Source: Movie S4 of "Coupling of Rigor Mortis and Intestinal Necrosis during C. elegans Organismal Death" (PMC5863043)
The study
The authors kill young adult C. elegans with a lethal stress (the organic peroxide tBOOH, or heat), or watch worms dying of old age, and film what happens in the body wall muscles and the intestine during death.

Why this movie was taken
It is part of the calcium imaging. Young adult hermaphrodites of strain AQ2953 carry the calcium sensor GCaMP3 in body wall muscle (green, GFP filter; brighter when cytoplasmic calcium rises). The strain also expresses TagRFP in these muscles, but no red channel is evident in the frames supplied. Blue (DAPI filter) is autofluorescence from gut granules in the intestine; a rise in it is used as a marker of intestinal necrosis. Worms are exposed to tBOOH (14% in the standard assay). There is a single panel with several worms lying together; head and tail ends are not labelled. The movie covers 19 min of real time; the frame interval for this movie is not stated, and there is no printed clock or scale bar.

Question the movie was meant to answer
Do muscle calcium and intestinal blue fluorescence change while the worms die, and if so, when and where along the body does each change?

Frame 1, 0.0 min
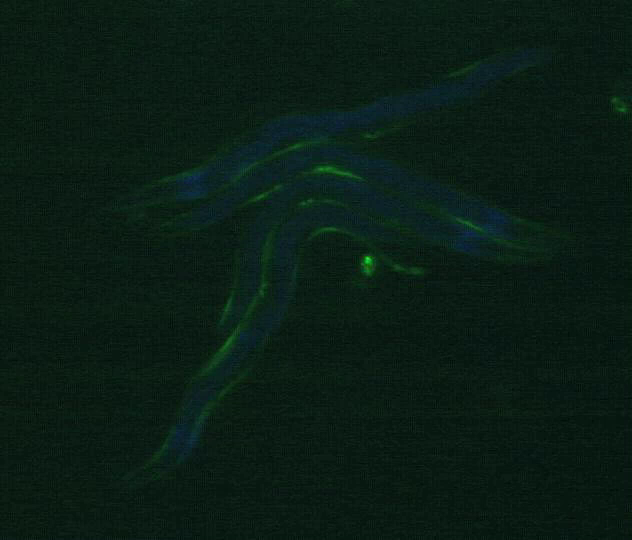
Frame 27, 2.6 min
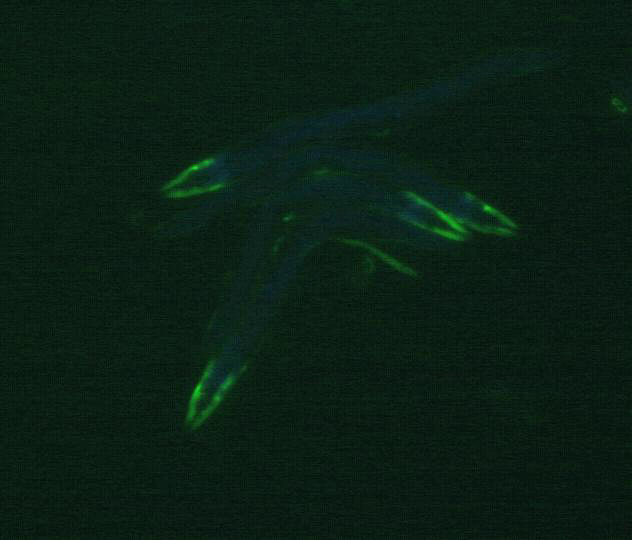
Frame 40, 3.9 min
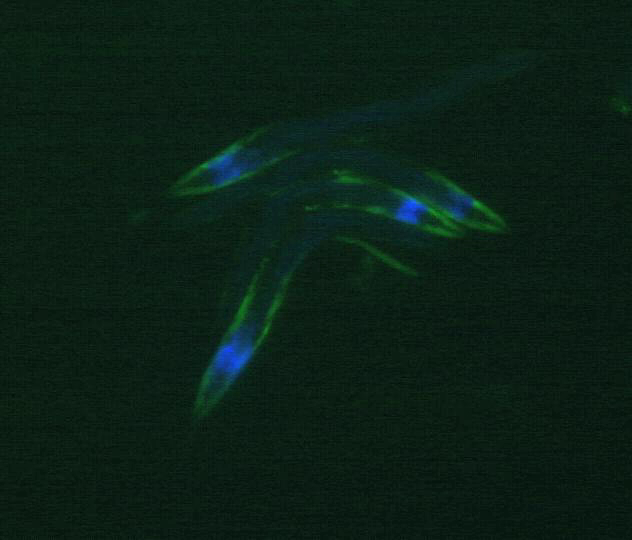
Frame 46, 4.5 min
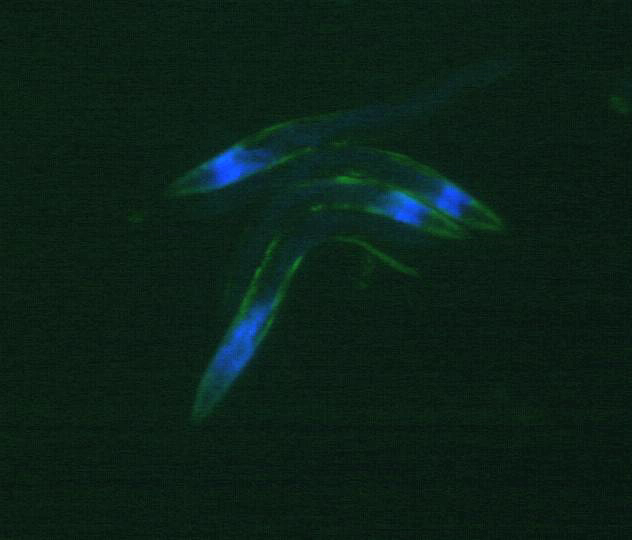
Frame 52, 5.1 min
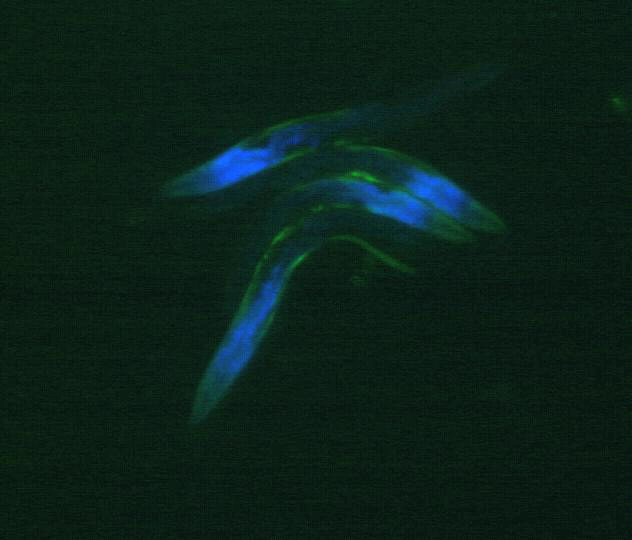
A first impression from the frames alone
Small animal goes through a muscle calcium rise and fall but never shows gut blue fluorescence. Seen: the strip is curved and dim at 0 min, straightens and brightens by about 0.5-1.0 min (before any adult head), then dims and stays nearly fixed to 19 min. Its free end seems to draw in and move slightly back out. No blue wave or diffuse fill appears in it, while all four adults nearby light up fully. Inference: if it is a larva, muscle calcium failure can occur without detectable gut necrosis, which argues against muscle failure being sufficient. Alternatives: too few gut granules to detect, the gut already dead, poor focus, or the object is not a whole larva.

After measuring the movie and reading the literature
Young larva dies first; gut result unclear
One tiny young worm lying beside the adults shows a muscle calcium surge about a minute before they do, but the movie is too coarse to say whether its thin gut also lit up.

What is missing comes first. This is one strip in one movie, with no brightfield, no raw blue channel and no independent death marker. Neither its identity as a larva nor the state of its gut can be proved here.

The muscle part is real. The strip tapers, changes shape in the first minute, and is 220-250 micrometres long if its oval neighbour is an egg (inferred). Its green signal rises about fourfold within half a minute, begins as patches, fills the body by 0.8 min, then decays. The visible adult heads rise at about 1.4-2 min. The free end pulls in by about 14 pixels and mostly returns, resembling the adult death contraction. A thin animal reached first by the peroxide is the simple reading, untested.

The gut part is undecided. No large blue wave appears. The nearest adult gains about 80 grey levels; a gut one sixth to one tenth as deep should gain 8-13, or 31-50 integrated units in an added-signal test. The strip does carry more blue, relative to red, at 0.8-5.7 min than later, by about 20 units (95% CI 13-28). Five empty positions show no such change, so adult glow is not the cause. But the egg-like oval drifts by -19 and another green object by +12. Compression can therefore make shifts of this size, and the excess is neither proof of gut blue nor ignorable. Only a burst near the top of the expected range is disfavoured.

Movie S1 holds the one other larva recognised, in one of four further movies. Its gut is faintly blue at the first frame and loses the blue in 2-3 min, before the adult's wave. That shows a larval gut can carry visible blue and lose it early. It does not show a burst, and it cannot test calcium.

Death fluorescence in larvae is known, smaller in L4 than in adults and ascribed to size (PMC3720247). The source paper does not discuss the larva. Its figures already plot dissociation in ageing worms: in Figure 3 about 23% lack gut fluorescence against 2-3% lacking contraction; in Figure S4, with this same strain, about 16% of 37 lack a clear gut wave against about 5% lacking a calcium wave. So muscle failure without detectable gut blue would not be a new class of event, though larvae and peroxide would be a new setting.

What remains is one L1-size animal showing the known calcium surge early. Staged L1s filmed from the first seconds, at higher magnification with raw data and a granule-independent necrosis marker, would decide the gut question.

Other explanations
1. True uncoupling: larval muscle calcium failure with no gut necrosis (about 10%). For: no visible wave. Against: limited sensitivity; an unspecific blue excess in the right window. Not excluded.
2. Gut burst before or at the start of filming (about 10%). For: the Movie S1 larva is blue at frame 1 and fading. Against: the muscle surge itself is inside the main movie, and adults show muscle first.
3. Part of an adult, or debris (about 3%). Against: separate tapering body, moves, patchy muscle-like signal.
4. Focus or bleaching makes the green curve (about 2%). Against: a fourfold rise in 0.5 min with a sharp outline. Bleaching may add to the slow decay.

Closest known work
PMC5863043 (source, opened) is nearest: same movie, strain and peroxide, adult calcium wave then DF; Fig. S4 implies calcium without clear DF in some aged adults. Larva not reported.
PMC3720247 (passages opened): hot-pick killing gives DF in larvae, smaller in L4 (N=26) than in adults. No muscle calcium; L1 not quantified in the passages read.
PMC6718543 (passages opened): peroxide-induced DF in L3 larvae of two parasitic nematodes, plate reader, no muscle signal.
PMC3735983 (opened, no larva passage).
Left as new: one L1-size animal with an earlier calcium surge. Searches 16, 17, 26, 33, 34, 38 found no report of that; titles and abstracts only.

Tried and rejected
Raw blue on the strip (6-14 levels) is not gut evidence: red is nearly equal. The blue-minus-red excess passed the empty-position control but failed specificity, since two other green objects drift -19 and +12; I no longer use it as evidence for gut blue. The wide-baseline band was replaced because the adult's halo bends it. Control colour slopes disagree (egg 0.08, adult head muscle 0.2-0.4), so no single crosstalk correction was trusted. At 0 min the excess is already +9, and at 0.2-0.5 min it ranges -15 to +16, so no onset after the calcium peak can be claimed. Movie S1 readings after about frame 28 are unreliable as the wall finder loses columns. Wave direction in the strip was not called.

